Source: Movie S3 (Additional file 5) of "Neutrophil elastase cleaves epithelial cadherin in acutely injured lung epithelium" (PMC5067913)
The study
The authors study neutrophil elastase (NE), a protease released by neutrophils, and ask how it affects the cell-cell adhesion protein E-cadherin and the lung epithelium, using protein extracts, cultured cells, mice and patient samples.

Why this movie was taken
It is one of a set of time-lapse recordings of confluent 16HBE human bronchial epithelial cells. Here NE (200 nM) was incubated with SLPI (400 nM), a serine protease inhibitor, before being added to the cells. Other movies in the set show NE alone and SLPI alone. Green is E-cadherin, labelled before recording with an antibody against its extracellular domain and a FITC secondary antibody. Single panel, inverted microscope, 10X magnification, 37 °C and 5% CO2. Images were taken every 15 min for 6 h; the file has about 25 distinct frames, many repeated. No clock or scale bar is visible in the frames supplied.

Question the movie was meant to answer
When the cells receive NE pre-incubated with SLPI, do the E-cadherin signal and the cell monolayer change over time, and if so how, when and where?

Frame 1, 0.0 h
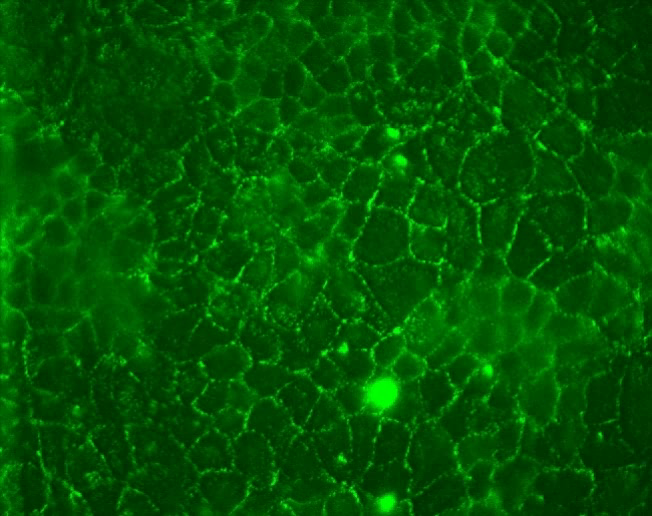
These human bronchial epithelial cells form a confluent sheet, held together by E-cadherin, whose extracellular domains bind those of the neighbouring cell while its cytoplasmic tail links through catenins to actin. In airway epithelium these junctions support the barrier and let the sheet bear tension. Neutrophil elastase is a serine protease that could cut the exposed extracellular domain, loosening adhesion. SLPI inhibits elastase one to one (PMC2365876), so a twofold molar excess should leave little free enzyme. The experiment therefore asks whether junctions persist when elastase is present but inhibited.

Around the large central cell the sheet looks intact: E-cadherin outlines closely packed polygonal cells of varied size, with no obvious gaps. One broad area far above and to the left of that cell already lacks clear outlines, so its junctions cannot be judged from this label. Elsewhere the borders are beaded rather than continuous, suggesting clustered cadherin or patchy antibody access to the closed contacts. Puncta over some cells are probably non-junctional or internalised E-cadherin, and hazier patches may be thicker regions out of focus. The intensely labelled round body is probably a dead or detaching cell that trapped antibody.

Because the antibody was bound beforehand, the signal follows mainly that labelled pool. Later dimming could mean cleavage, but also endocytosis, antibody loss or bleaching; separation of neighbours would be stronger evidence of failed adhesion.

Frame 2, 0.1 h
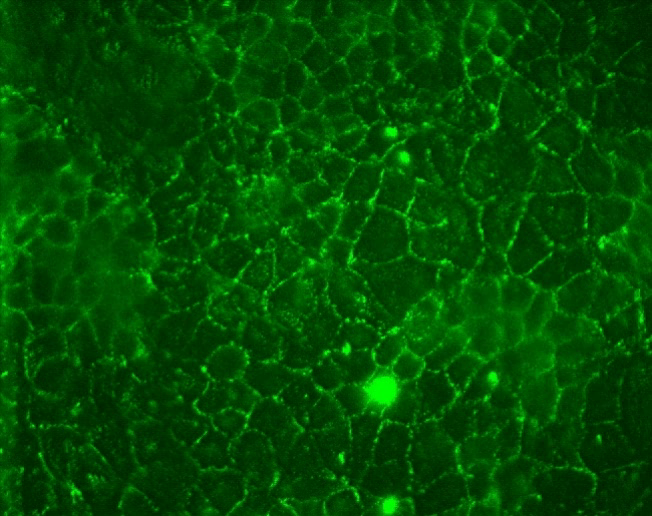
The epithelium keeps its adhesion over this first recorded step, while its cells shift slightly against one another. The large central cell and its neighbours can be matched one to one, still meet along beaded E-cadherin borders, and show no gap between them. Borders bend and vertices move by a fraction of a cell width, as expected when actomyosin tension is redistributed through contacts that still hold.

The main change is in the diffuse signal: the haze over the whole field falls by about a tenth, and contacts stand out better against it, including those in the hazy cluster, beside the rounded body and left of the large cell. A simultaneous, field-wide fall is more likely from a focus change or clearing of unbound antibody than from clusters moving along individual membranes, and it is not a loss of junctional E-cadherin. A few short segments to the right of the large cell do fade. The rounded body stays in place with neighbouring borders converging on it, so it is probably still attached to the sheet.

Early stability fits inhibited elastase, but it is too soon to show protection.

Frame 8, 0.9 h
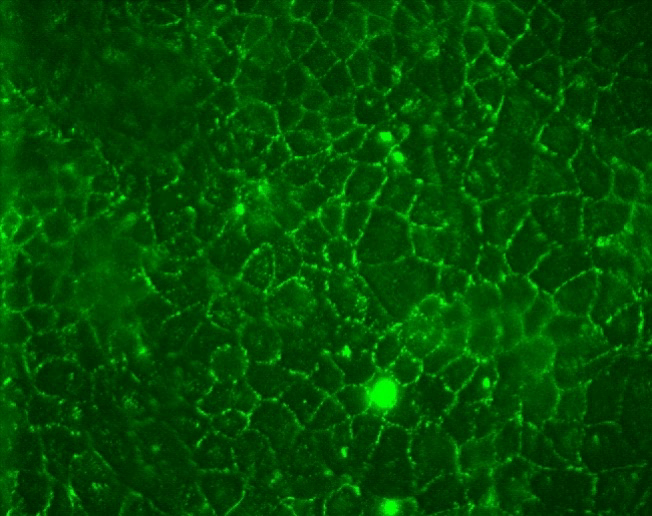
The epithelium remains cohesive through the first hour, with its cells making small adjustments within the sheet rather than pulling apart. The large central cell keeps its main neighbours, and the small cells above the rounded body stay packed together, their shared borders bending slightly. Adhesion therefore still holds while cortical tension and cell shape vary.

E-cadherin outlines become more distinct among the small cells left of the large cell and in the hazy cluster to its lower right, while the large cell's lower border fades. Because that border also dims and returns within the interval, focus or sheet height is a likelier cause than progressive cleavage. The more beaded contacts could also reflect cadherin clustering, perhaps promoted by the bivalent antibodies.

The rounded body loses its short pointed projection but stays encircled by neighbours; it has probably rounded further without yet leaving the sheet. The absence of widespread separation is compatible with SLPI blocking elastase, though NE alone is the needed comparison.

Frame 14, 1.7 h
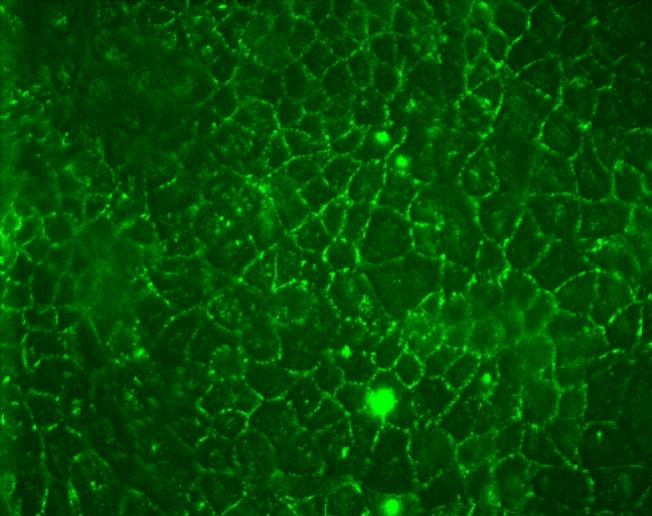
The epithelium around the large central cell continues to remodel without losing cohesion: individual cells change shape while their E-cadherin contacts stay closed. Left of that cell, one puncta-bearing cell narrows from a rounded outline to a near triangle with straighter edges, probably because actomyosin tension pulls on borders that still transmit force. The puncta over it and some neighbours persist, consistent with labelled cadherin in endosomes or on the upper membrane.

The sheet farther out does not behave uniformly. To the left of the rounded body, well beyond its immediate neighbours, beaded outlines have been giving way to soft spots over the cells, and by 1.7 h about 40% of the outline length seen there at the start is gone, while the centre keeps its outlines. No hole with retracting edges opens, so uptake of labelled cadherin, local shedding or that part of the sheet leaving the focal plane all remain possible.

The rounded body shrinks by nearly a fifth in projected area and becomes rounder, though it stays ragged and has a pointed projection toward the border below. It also shifts away from the small cells above it after 1.3 h, and those cells show a clear, nearly continuous border facing it. This suits a dying cell that is compacting but still tethered.

Cohesion still fits inhibited elastase but cannot by itself demonstrate SLPI protection.

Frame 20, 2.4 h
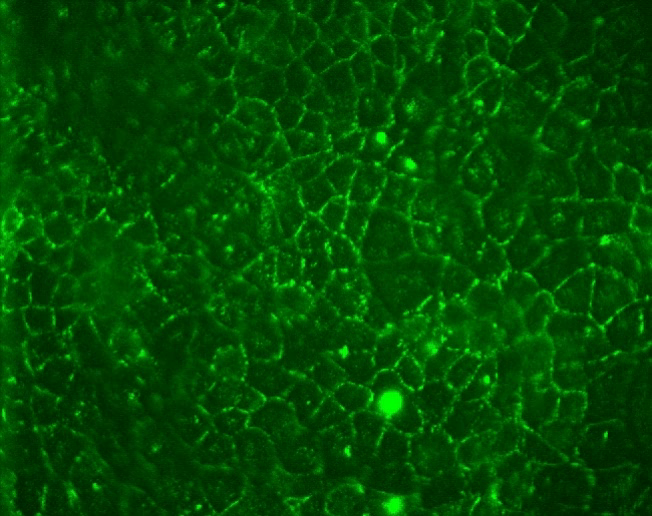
The epithelium stays closed while the rounded body compacts further, as expected of a dying or detaching cell whose cortex contracts while its neighbours keep their own contacts. Its projected area falls by another quarter or so, and its ragged fringe retracts mainly between 1.8 and 1.9 h, leaving a smaller, smoother sphere with only a short stalk toward the border below. Neighbouring cells now show curved E-cadherin borders facing it, with no widening hole. Extrusion itself is not visible.

Elsewhere, the cells left of the large central cell keep adjusting their shapes along beaded contacts. In the hazy cluster to its lower right, a compact spot appears by about 2.2 h and persists; labelled cadherin may be gathering in vesicles or surface clusters, but trapped antibody is also possible.

Above and to the right of the large cell, the bigger cells begin to lose outline: long contacts blur or break, and spots become conspicuous over the cell bodies, with roughly a fifth less traceable outline than at 1.7 h. Contacts in the hazy cluster are not reduced. No gap opens beside the fading borders, so the loss of label does not amount to adhesion failure, and uptake or defocus could explain it as well as cleavage. That remains compatible with SLPI-inhibited elastase.

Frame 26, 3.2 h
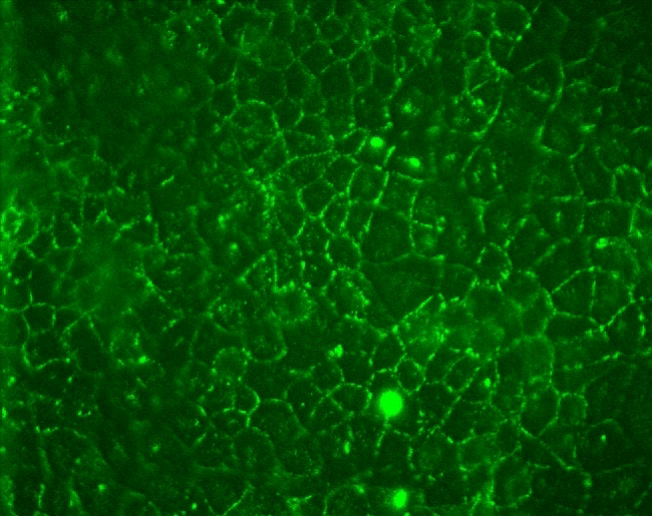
The epithelium keeps its adhesion past three hours, with its cells still changing shape through closed contacts. One small cell above the rounded body contracts into a more compact polygon, and its E-cadherin outline, broken at its lower corner at 2.4 h, now meets there. This fits cortical tension reshaping a cell whose junctions hold, although labelled clusters sliding along the membrane could also fill the break.

The border to the right of the rounded body breaks into separate puncta. That could be local cadherin clustering, uptake or loss, but no gap opens beside it. The body keeps its size and its stalk, so compaction has paused and it remains tethered.

The compact spot in the hazy cluster spreads into scattered puncta by about 2.9 h, so it was more transient than I suggested, probably a loose group of vesicles or surface clusters. Several contacts elsewhere look sharper than at 2.4 h, so the earlier dimming was not steady cleavage. Continued cohesion still fits SLPI-inhibited elastase.

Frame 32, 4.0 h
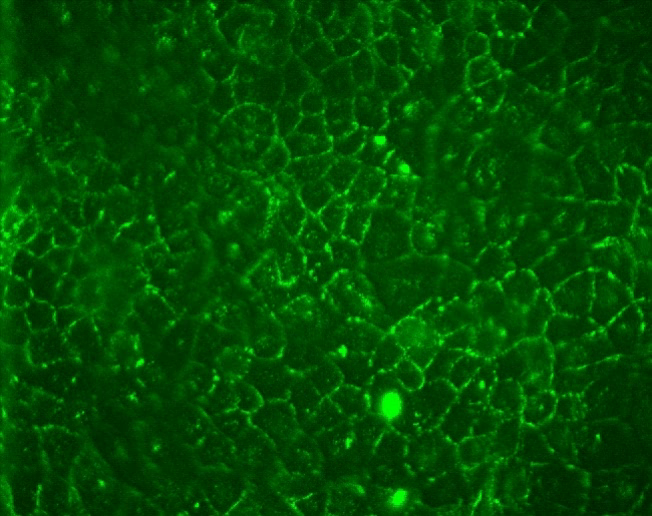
The epithelium still holds together at four hours, but labelled E-cadherin looks patchier at some contacts. The long borders between the larger cells above and to the right of the large central cell grow fainter from about 3.6 h, and the cell above it loses definition along its right side by 4.0 h. No gap opens there. Small-cell contacts at the top of the sheet and those above and right of the large cell all soften together in the hour's last steps, while the hazy cluster and the cells left of the large cell stay distinct. Such a shared dip suggests that parts of an uneven sheet have moved out of focus, although cadherin uptake, slow shedding by residual protease or bleaching could add to it.

In the hazy cluster, the diffuse signal draws into one rounded, cell-sized patch, mostly by 3.7 h, while its bounding contacts persist; probably that cell is doming upward.

The rounded body elongates from about 3.7 h and its stalk shortens, bringing it close to a junction where neighbouring borders meet. It is probably being squeezed or pulled by its remaining attachment, but it has not left. The small cell above it now has a broken left border. Overall cohesion still fits inhibited elastase.

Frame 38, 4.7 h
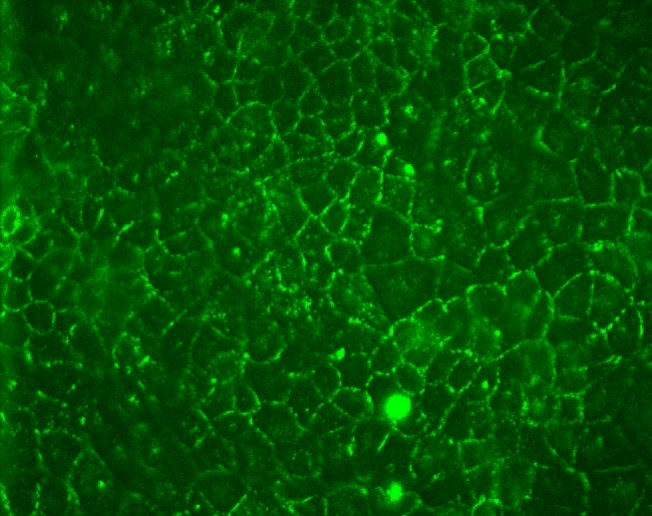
The epithelium remains cohesive, and contacts that had faded come back. The cell above the large central cell regains a beaded right border from about 4.2 h, and the thin line between the two persists. Outlines return in the same step in well-separated parts of the sheet, so the fading at 4.0 h was largely a change in focus or sheet height rather than lost E-cadherin. Immediately left of the large cell, however, contour segments increasingly give way to scattered puncta by 4.7 h, suggesting cadherin clustering or uptake; local cleavage remains possible. Above and to the right of the large cell, outlines stay sparser than in the first hours. No hole opens in either place.

The rounded body broadens from an oval toward a sphere about a quarter larger in projected area, mainly by 4.5 h. It may be swelling as a dying cell or rising from the sheet, since defocus could add to its apparent size. The cell to its left gains a more continuous border facing it, and the small cell above regains its left border while its right side becomes beaded.

The hazy patch grows more diffuse, weakening my doming suggestion. Continued cohesion still fits inhibited elastase.

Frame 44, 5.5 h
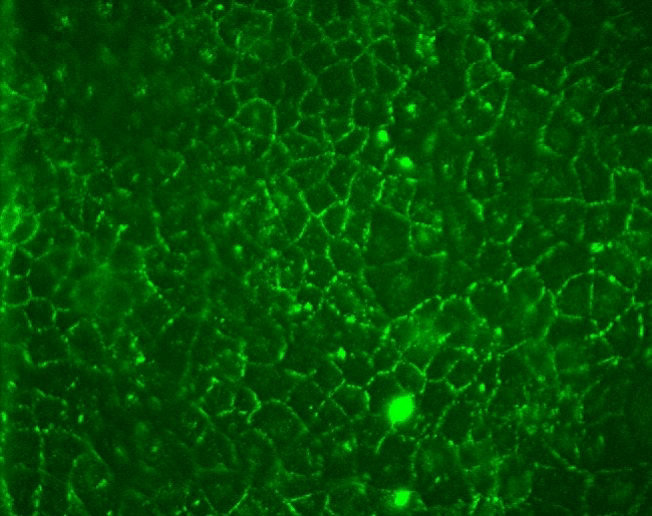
The epithelium stays joined at 5.5 h, and many contacts that looked fragmented regain outlines. Left of the large central cell, scattered E-cadherin puncta line up as beaded polygonal contours from about 5.2 h, clearest at 5.5 h. This weakens my 4.7 h suggestion of progressive uptake or cleavage there, because the contacts evidently still carry label. Outlines sharpen at 5.5 h in distant parts of the sheet too, so a return to focus explains the recovery better than clusters regrouping along these particular membranes. The large cell's upper border grows fainter, but no gap opens beside it.

The rounded body changes from a sphere to a tapered oval, slightly by 5.0 h and most clearly by 5.5 h. One end points toward the small cell above, and a stalk links the other to the junction below, where a detached border segment now curves in to meet it. Its projected area hardly changes over the interval, so neighbour tension or attachment probably stretches the body, and steady swelling looks less likely. It has not left the sheet. Lasting cohesion remains compatible with SLPI-inhibited elastase.

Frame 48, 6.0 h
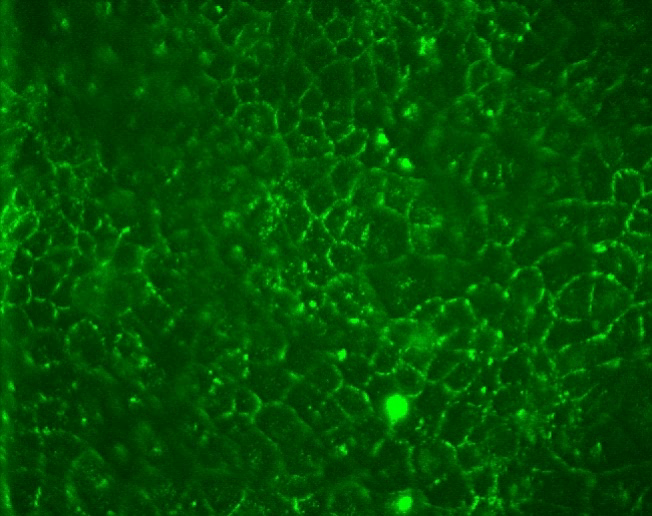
The epithelium reaches six hours still joined, while the rounded body pulls in the end that pointed toward the small cell above. It is rounder by 5.7 h, then forms a smaller teardrop tapering toward the junction below by 6.0 h. The small cell above now shows a curved E-cadherin border on the side facing it, so that neighbour probably keeps its own contacts while the body stays tethered below. Release from the sheet is not seen.

Left of the large central cell, the contours blur back into puncta from 5.7 h. In the final step, to 6.0 h, borders soften across the whole sheet at once, with almost a fifth less traceable outline in 15 minutes; the large cell's right border nearly disappears, while puncta over its middle sharpen. A focus shift toward the cells' upper surface explains all three, and loss of E-cadherin that sudden and uniform is unlikely, although slower uptake or loss of label may lie beneath it.

No gap opens across six hours of remodelling. In the companion recording with NE alone, E-cadherin outlines break up and dark holes widen between cells. That contrast supports SLPI blocking elastase, with one field per condition.

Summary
Bronchial epithelial cells adhere through E-cadherin, which joins neighbours outside the cell and links through catenins to actin inside, so the sheet can change shape without opening. Elastase could cut the exposed domain; SLPI, in twofold excess, should block most of it. Around the large central cell, cells shifted and reshaped for six hours while most beaded contacts persisted, probably as cortical tension redistributed. Labelled E-cadherin thinned regionally: far left of the rounded body by 1.7 h, above and right of the large cell from about 2.4 h, but not in the hazy cluster to its lower right. Over the whole field, traceable outline stayed within about an eighth of its starting length through 5.7 h; the sharp fall at 6.0 h came everywhere at once and is probably focus. The rounded, probably dying body shrank from the start to nearly half its projected area by 2.4 h, then changed between oval, sphere and teardrop from 3.7 to 6.0 h, still apparently tethered. No obvious gap opened.

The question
The monolayer shows no obvious retraction or hole through 6.0 h, although E-cadherin label alone could miss small gaps where borders disappear. The labelled signal does change, but unevenly and early: outlines weaken on the far left within two hours and above and right of the large cell over the next hours, with dips and recoveries at 4.0 to 4.2 h and 5.2 to 5.5 h shared by distant regions, as focus changes would be. The companion recordings help. With NE alone, traceable outline falls by about three quarters and dark holes widen between cells; in bright field, NE-treated cells round up and separate. With SLPI alone, outlines also thin, by about a third, into short segments without such rounding or widening holes. Partial loss of label therefore needs no added elastase, and probably reflects uptake, antibody loss, bleaching or focus. What SLPI appears to prevent is the opening of the sheet, which supports elastase inhibition, though from one field per condition. In other lung epithelial cells, SLPI also limited elastase-induced detachment, incompletely at some doses (PMC2365876).

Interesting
First, the rounded body remains tethered for six hours while neighbours keep E-cadherin borders facing it. This could be stalled extrusion of a dying cell, or debris resting on the sheet. Confidence is low to moderate; a viability dye, actin label and confocal z-stacks would distinguish them.

Second, label loss is regional: contacts to the lower right of the large cell remain beaded at 6.0 h while those above and right thin and spots become conspicuous over the cell bodies. Uptake of cadherin may vary with cell size or tension, but an uneven or tilted sheet is a strong alternative. I am fairly sure of the pattern, not its cause; z-stacks with a membrane marker and tagged E-cadherin would test it.

Third, loss of label and loss of cohesion come apart: outlines thin with inhibited elastase and with SLPI alone, yet obvious gaps appear only with NE alone. Antibody-labelled cadherin may be taken up, perhaps helped by bivalent crosslinking, while unlabelled cadherin and other junctions hold the cells. Confidence is moderate for the contrast and low for the mechanism; Fab labelling, endocytosis inhibitors and a barrier assay would help.

